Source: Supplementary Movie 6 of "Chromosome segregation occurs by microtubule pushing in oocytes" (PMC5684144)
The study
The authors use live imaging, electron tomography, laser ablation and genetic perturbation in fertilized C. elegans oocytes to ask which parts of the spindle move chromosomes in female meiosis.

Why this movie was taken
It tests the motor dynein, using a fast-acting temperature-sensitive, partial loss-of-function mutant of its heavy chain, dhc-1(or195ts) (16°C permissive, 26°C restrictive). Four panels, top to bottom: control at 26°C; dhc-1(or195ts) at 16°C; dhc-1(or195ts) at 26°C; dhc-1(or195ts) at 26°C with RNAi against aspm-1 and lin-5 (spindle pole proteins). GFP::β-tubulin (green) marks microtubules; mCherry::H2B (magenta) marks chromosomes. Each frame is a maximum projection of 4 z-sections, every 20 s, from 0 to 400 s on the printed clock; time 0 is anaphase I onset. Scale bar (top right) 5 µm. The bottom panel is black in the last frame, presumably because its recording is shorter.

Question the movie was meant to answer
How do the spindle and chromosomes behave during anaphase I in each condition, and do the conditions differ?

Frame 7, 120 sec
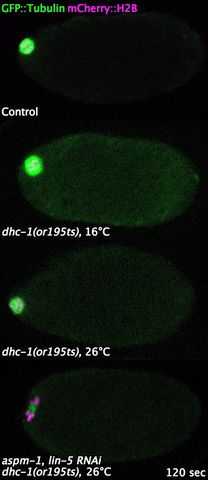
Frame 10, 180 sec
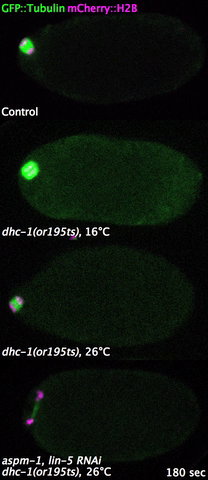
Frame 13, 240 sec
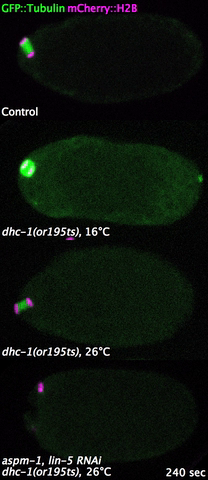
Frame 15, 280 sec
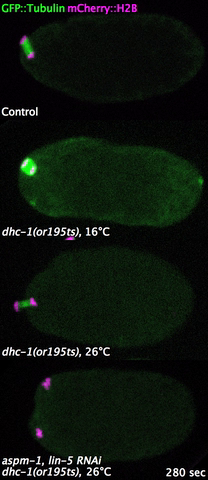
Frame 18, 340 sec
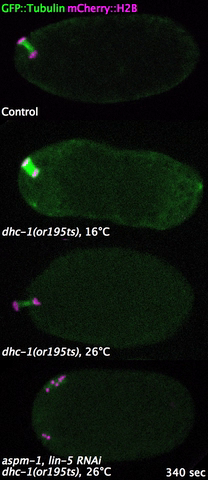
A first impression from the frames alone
A deep transient furrow forms between the masses, beside the midzone link, and relaxes without enclosing either set. Seen: the cortex starts to dent by about 180 s, folds in about 3 µm at 220–260 s, is nearly gone at 280 s and rounded out by 300 s. The link disappears while the furrow is deep. Known: polar body furrows are positioned by the meiotic spindle, and misplaced spindles can induce abnormal ingressions. Inference: a midzone lying parallel to the cortex may act as a furrow-inducing signal in the way a mitotic midzone does, and the furrow may regress because the stabilizing midzone is lost. The furrow could itself sever the link.

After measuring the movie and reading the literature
Failed polar-body furrow beside a sideways spindle
In one worm egg whose chromosomes separated sideways along the surface, the membrane dented about 3 µm between the two sets for about a minute and then smoothed out, which most resembles a known kind of failed polar-body division.

What cannot be tested comes first: there is one oocyte, a projection of four sections, no membrane or myosin marker, and 20 s sampling. Cause and mechanism are therefore open.

Normally a C. elegans oocyte turns its meiotic spindle end-on to the surface and a contractile ring closes around the outer chromosomes. In the bottom egg (aspm-1 and lin-5 RNAi in dhc-1(or195ts), 26°C) the two sets separate sideways along the surface.

The dent is real in this egg. Depth is at the 0.3 µm floor until 80 s, 0.6–1.2 µm at 100–200 s, 3.0 µm at 220–240 s, 2.5 at 260 s, 0.8 at 280 s and 0.3 from 300 s. It lies between the masses, outside the midzone.

The furrow probably did not cut the link. Midzone tubulin falls from 7.3 to 2.9 times cytoplasm between 160 and 200 s while the dent is about 1 µm, and is near background by 220 s, when the dent is first deep. A final cut is not excluded.

The relaxation is confounded. The lower mass nearly leaves the slab by 260 s and returns in one frame at 280 s, with a cytoplasmic brightness rise of about 19% and a softer edge, although similar brightness steps occur in other panels. Decline before the step, rounding after it and a smooth end with both masses inside the outline support some true relaxation. Whether a mass was briefly enclosed cannot be judged.

The furrow does not repeat in 0 of 2 other parallel-spindle oocytes: aspm-1 RNAi (≤0.6 µm) and aspm-1+lin-5 RNAi in Movie 4 (by eye). This counts against the midzone being sufficient, and also against my own account unless their ring is absent or off the slab. Dents beside outward-facing spindles occur in other eggs.

By inference, the best account is a polar-body ring that starts on time, meets a badly oriented spindle, does not close and relaxes. In published klp-7, zyg-9 and cls-2 oocytes the ring usually collapses into one furrow that regresses (also), and furrowing normally relaxes at the end of telophase I. A central-spindle furrow between two parallel sets is known in mouse eggs.

Fig. 4, which holds this experiment, shows crops and separation curves; the text read does not mention the dent. What is left as new is one example of slightly different geometry.

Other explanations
1. Midzone-induced furrow, as in mitosis (about 20% as the main cause). For: position between the masses; in mouse eggs a parallel spindle has a RhoA furrow over its central spindle. Against: 0 of 2 other parallel-spindle oocytes dents over its midzone or between its masses (Movie 4 has no tubulin channel, so its midzone is inferred); a ring off the slab is possible. Here the deep phase starts as the link reaches background.
2. Global, spindle-independent anaphase furrowing that happens to fall here (about 12%). For: such ingressions are normal in meiosis I. Against: those are described as shallow; this is 3 µm and next to the spindle.
3. Oblique view of an ordinary polar-body cup, with focus change making it appear to relax (about 8% as the whole story, likely a contributor). For: dim lobes in projection, lower mass leaving and re-entering, step at 280 s. Against: decline before the step; both masses within a round outline at 340 s.
Sub-claims. Furrow severs the link: disfavoured, since the midzone falls 7.3 to 2.9 while depth is 0.8–1.2 µm; 20 s sampling cannot exclude a final cut. Midzone loss causes regression: the order fits (link gone 220 s, relaxation 260–300 s), untested.

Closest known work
Nearest: PMC10569601 (opened): in klp-7, zyg-9 and cls-2 C. elegans oocytes the polar-body ring distorts and usually collapses into one prominent furrow that regresses with failed extrusion. Same outcome; different genes. Left as new: only the geometry, a notch between two well-separated sets of a sideways spindle, in one oocyte.
PMC7571700 (opened): cls-2 oocytes, 7 of 19 with a single spindle-associated furrow in section, 7 of 19 with two that retract; mei-1 furrows also regress. Differs: abnormal spindles, not a segregated parallel anaphase spindle.
PMC4412107 (opened): cortical furrowing normally relaxes at the end of telophase I; spindles over 4 µm have deep furrows. Spindles there rotate.
PMC8448345 (opened): mouse anaphase II, parallel spindle, central-spindle furrow between the two sets, which drives rotation. Same geometry, other species; ends in extrusion.
PMC10775986 (opened): polar body failures after spindle bending or breakage; spindles start perpendicular.
PMC3201802 and PMC4551317 could not be opened. PMC7571700 cites earlier work for untranslocated spindles inducing deep furrows towards them, so even this geometry may be in print.

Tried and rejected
Tests needed but not possible here: full-depth z-stack; NMY-2, anillin, centralspindlin or membrane markers; more oocytes of this genotype; sampling faster than 20 s.
Segmentation noise rejected: floor 0.3 µm before 100 s here, and ≤0.6 µm throughout aspm-1 RNAi. Repeated frames rejected: differences 3.8–4.5 in frames 2–18. Focus artefact rejected as a full account, kept as a confounder at 260–280 s.
Limits of the depth measure: it recovers 2.0 µm dents in the Movie 3 control, but also reads 1.9–2.4 µm there at -60 to 0 s and 2.6 µm at 0 s in the dhc-1 26°C egg, so depth alone is not specific for a furrow. It misses narrow dents beside extruding masses (main control, at most 1.0 µm at 360–400 s). Movie 4 values up to 1.6 µm lie mostly at a far corner, so absence there rests on viewing.

